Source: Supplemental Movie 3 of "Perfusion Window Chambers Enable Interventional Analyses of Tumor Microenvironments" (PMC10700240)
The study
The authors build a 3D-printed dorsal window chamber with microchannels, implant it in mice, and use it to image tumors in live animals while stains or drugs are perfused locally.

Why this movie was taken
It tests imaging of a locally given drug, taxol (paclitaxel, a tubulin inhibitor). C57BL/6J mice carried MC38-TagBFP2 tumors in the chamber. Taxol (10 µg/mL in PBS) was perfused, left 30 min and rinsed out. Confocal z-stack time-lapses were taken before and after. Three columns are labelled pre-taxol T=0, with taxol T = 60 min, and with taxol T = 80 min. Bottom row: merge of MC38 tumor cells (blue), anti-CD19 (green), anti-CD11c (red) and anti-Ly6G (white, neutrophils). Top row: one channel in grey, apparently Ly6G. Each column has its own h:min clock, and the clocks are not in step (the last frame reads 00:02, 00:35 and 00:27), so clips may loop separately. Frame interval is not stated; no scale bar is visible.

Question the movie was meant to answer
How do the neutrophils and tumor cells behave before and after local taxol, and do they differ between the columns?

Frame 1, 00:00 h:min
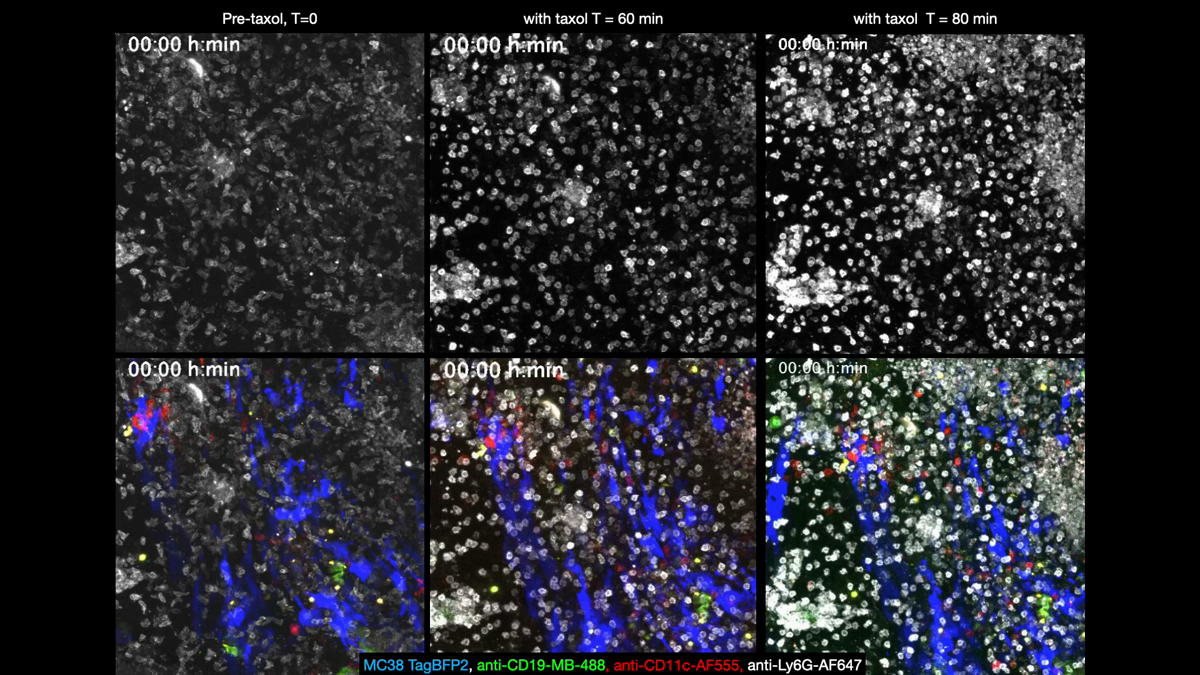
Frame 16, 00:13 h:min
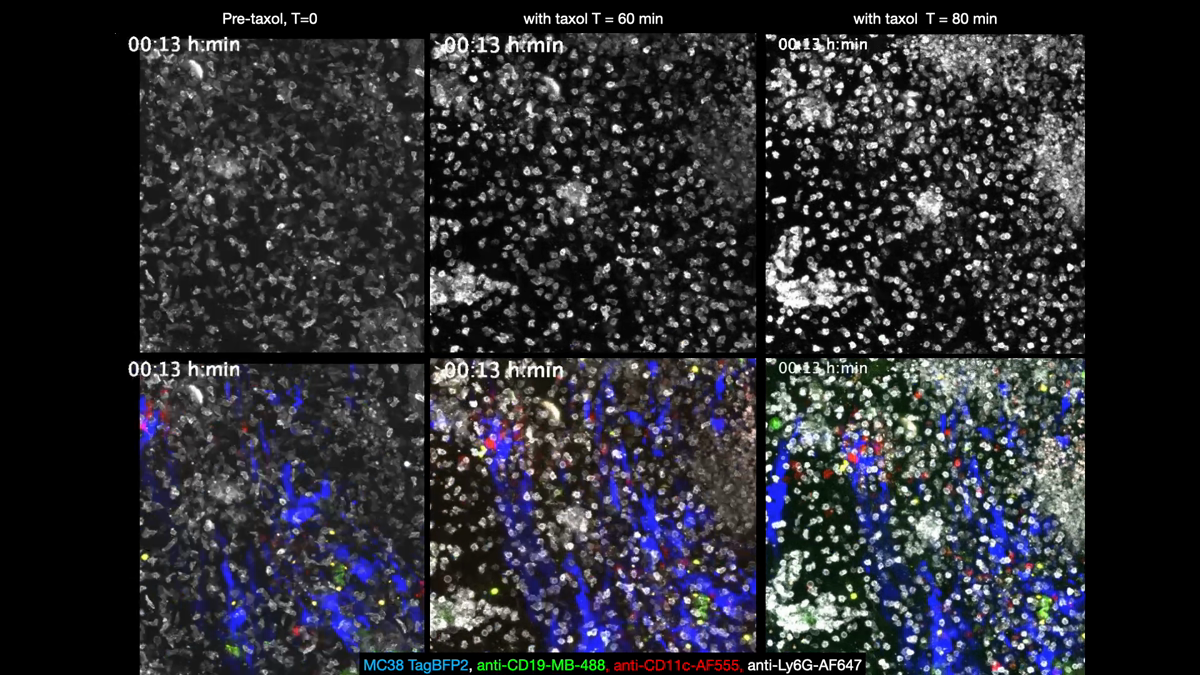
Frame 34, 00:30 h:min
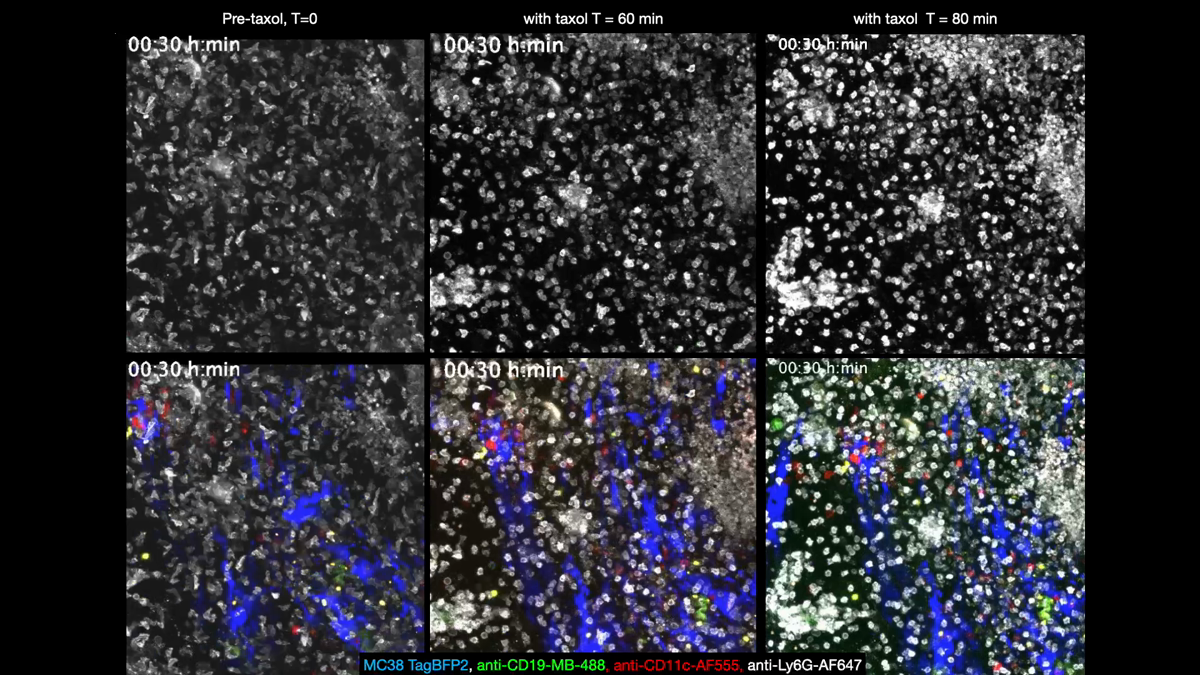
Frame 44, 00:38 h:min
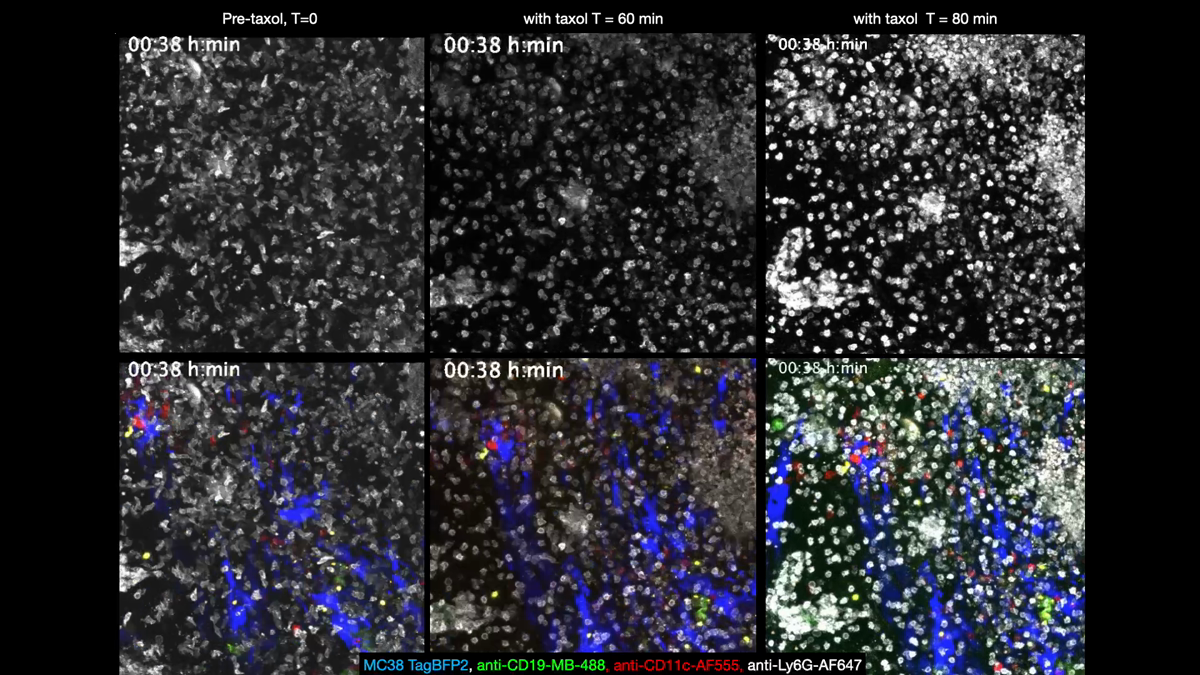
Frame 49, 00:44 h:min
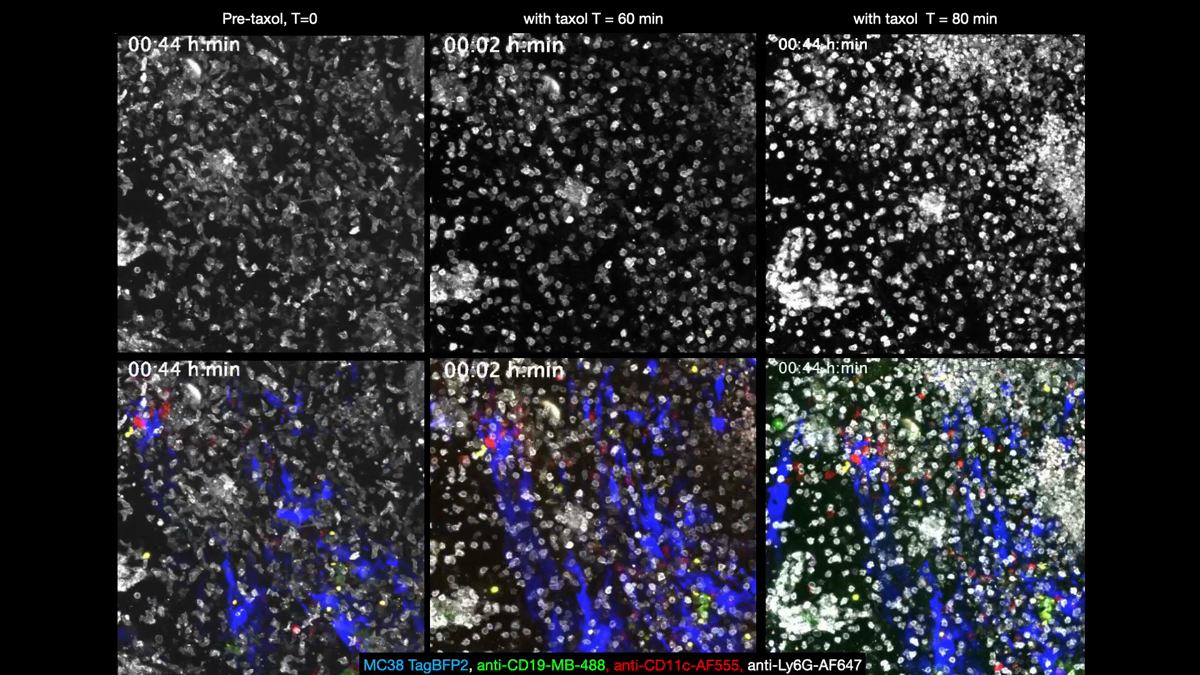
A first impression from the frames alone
Neutrophils round up first and stop moving later: shape loss and arrest look like separate steps. Seen: at the first 60-min time point most neutrophils are already smooth rings, yet only about half to six in ten hold their place per step. At 80 min about 85% hold place per step early and about 99% late, with little further change in shape. Cell arrangement places the 80-min clip after the 60-min clip, so movement falls after rounding and after the rinse. Known: the notes cite work in which taxol disturbed neutrophil and T-cell polarity without slowing them. Inference: loss of polarity may come first, and a second process (actomyosin failure, energy loss, cooling, hypoxia or death) may then stop the cells. A simple effect of stabilized microtubules explains the first step better than the second.

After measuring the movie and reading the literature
Taxol-treated neutrophils round up, then slow further
In one tumor movie, neutrophils are already rounder and mostly slowed at the first image after local taxol, and their remaining movement then fades with no further rounding, but the movie cannot show whether rounding came before slowing.

The movie cannot test the central claim, that neutrophils round up before they slow. Nothing was imaged between taxol and the 60-min clip, and there is no vehicle arm in what I read. What can be tested is the pattern afterwards, in one field of one animal.

Each column is a short loop of 24, 15 and 21 images, 2.74 min apart. Matching each isolated Ly6G cell to the next image, 20% of 4216 cell-steps held place before taxol, 69% of 3204 in the 60-min clip and 97% of 5064 in the 80-min clip. Chance gave 0-5%, and gain or noise did not change the result. Cell positions confirm the clip order: the first 80-min image resembles the last 60-min image most (0.56, against 0.25 for the first).

Shape changed between the pre-taxol and 60-min clips, from median aspect ratio about 1.75 to about 1.45, then stayed flat or drifted slightly back. About half the cells, not most, are near round. Over the same clips movement went on falling. About 170 of 614 tracked starts at 60 min moved more than 4 px in 8 steps, largely independently of neighbours, against 0-4% at 80 min. Among matched cells shape did not predict displacement (rho 0.01). However, when lost cells are counted, round cells held place more often than elongated ones (75% of 1278, 67% of 1090). The 351 fast steps were as round as held ones and rounder than 699 held steps before taxol, but some of these matches may be false, so that cell-level test is only suggestive.

Most of the slowing is not later than the rounding. The paper's speeds, 3.1, 0.8 and 0.3 um/min, put about 82% of the loss by the 60-min clip. The rest declines gradually, at similar fitted rates in both clips (47 and 64 min), though an abrupt change in the gap between them cannot be excluded. One progressive effect fits as well as two steps. Tumor and CD11c channels also become more static, so general decline may contribute.

The fall in speed is in the text and Fig 6. Rounding is visible in Fig 6b but not described in the passages read. Taxol made T cells spherical and stationary at nearly this dose (PMC2808253), whereas a review says it spares leukocyte velocity (PMC7900162). What is left as new is modest: movement fading in vivo without further change of shape. Clock labels conflict (80 against 120 min), so absolute timing is unsafe.

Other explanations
1. Two separate processes, polarity loss then independent arrest (the reader's reading). FOR: shape flat while speed falls; rounded cells still move; 60-min movers rounder than pre-taxol held cells. AGAINST: onset order unseen; most speed lost by the time rounding is first seen; a saturated shape measure with falling speed also fits one process; round cells hold slightly more often (0.75 versus 0.67). Needs early imaging, a death dye and a myosin test, none possible here. About 15%.
2. General decline of the preparation (anesthesia, hypoxia, cooling, phototoxicity, rinse, death). FOR: no vehicle; blue and red channels also become more static (step correlation 0.88/0.86 pre, 0.97/0.94, then 0.99/0.99), though brightness and drift differ and those cells met taxol too; a small rise in holding already before taxol (0.19 to 0.27). AGAINST: no arrest over the 1 h pre-taxol clip; no obvious lysis. About 20%, and it may add to the main reading.
3. Projection, display or matching artefact. FOR: chance matches (26-34%), overlapping cells inflating pre-taxol elongation, dimming at the end of the 60-min clip (48.9 to 33.2). AGAINST: gain and noise controls; the difference in holding far exceeds chance. About 5% for the whole pattern; more for the cell-level shape test.

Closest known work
Nearest: PMC2808253 (opened). Taxol, 10 uM for 30 min, left most CCRF-CEM T cells stationary and spherical on ICAM-1. Same: rounding with arrest at nearly the same dose. Differs: T-cell line in vitro, minutes of imaging, no time course of residual movement.
PMC10700240 (source, opened): same fall in speed; no shape measurement.
PMC7900162 (review, opened): taxol disturbs polarity and directional movement of T cells and neutrophils without changing velocity (cites Niggli 2003, Yadav 2019; originals not opened). Differs: speed falls strongly here.
PMC8218694 (opened): zampanolide, another stabilizer, leaves T-cell chemotaxis and transmigration largely intact and rounds melanoma cells.
PMC7265309 (word search only; abstract): microtubules and dendritic-cell shape; no taxol match.
Left as new: in one in vivo field, remaining neutrophil movement declines while shape does not change further. No closer paper in checks.

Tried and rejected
Rejected: display gain or noise; chance matching as the source of the difference in holding; tissue drift as the main source of 60-min movement; reversed clip order; further rounding during the drug clips. Weakened, not rejected: rounding as a by-product of slow movement (60-min movers are rounder than pre-taxol held cells, but false matches and overlapping cells affect both groups). First cross-clip match failed (0.05-0.1 at equal scale) until an 8% magnification difference was found. Could not run: onset order, absolute time, 3D tracks, vehicle, death dye.

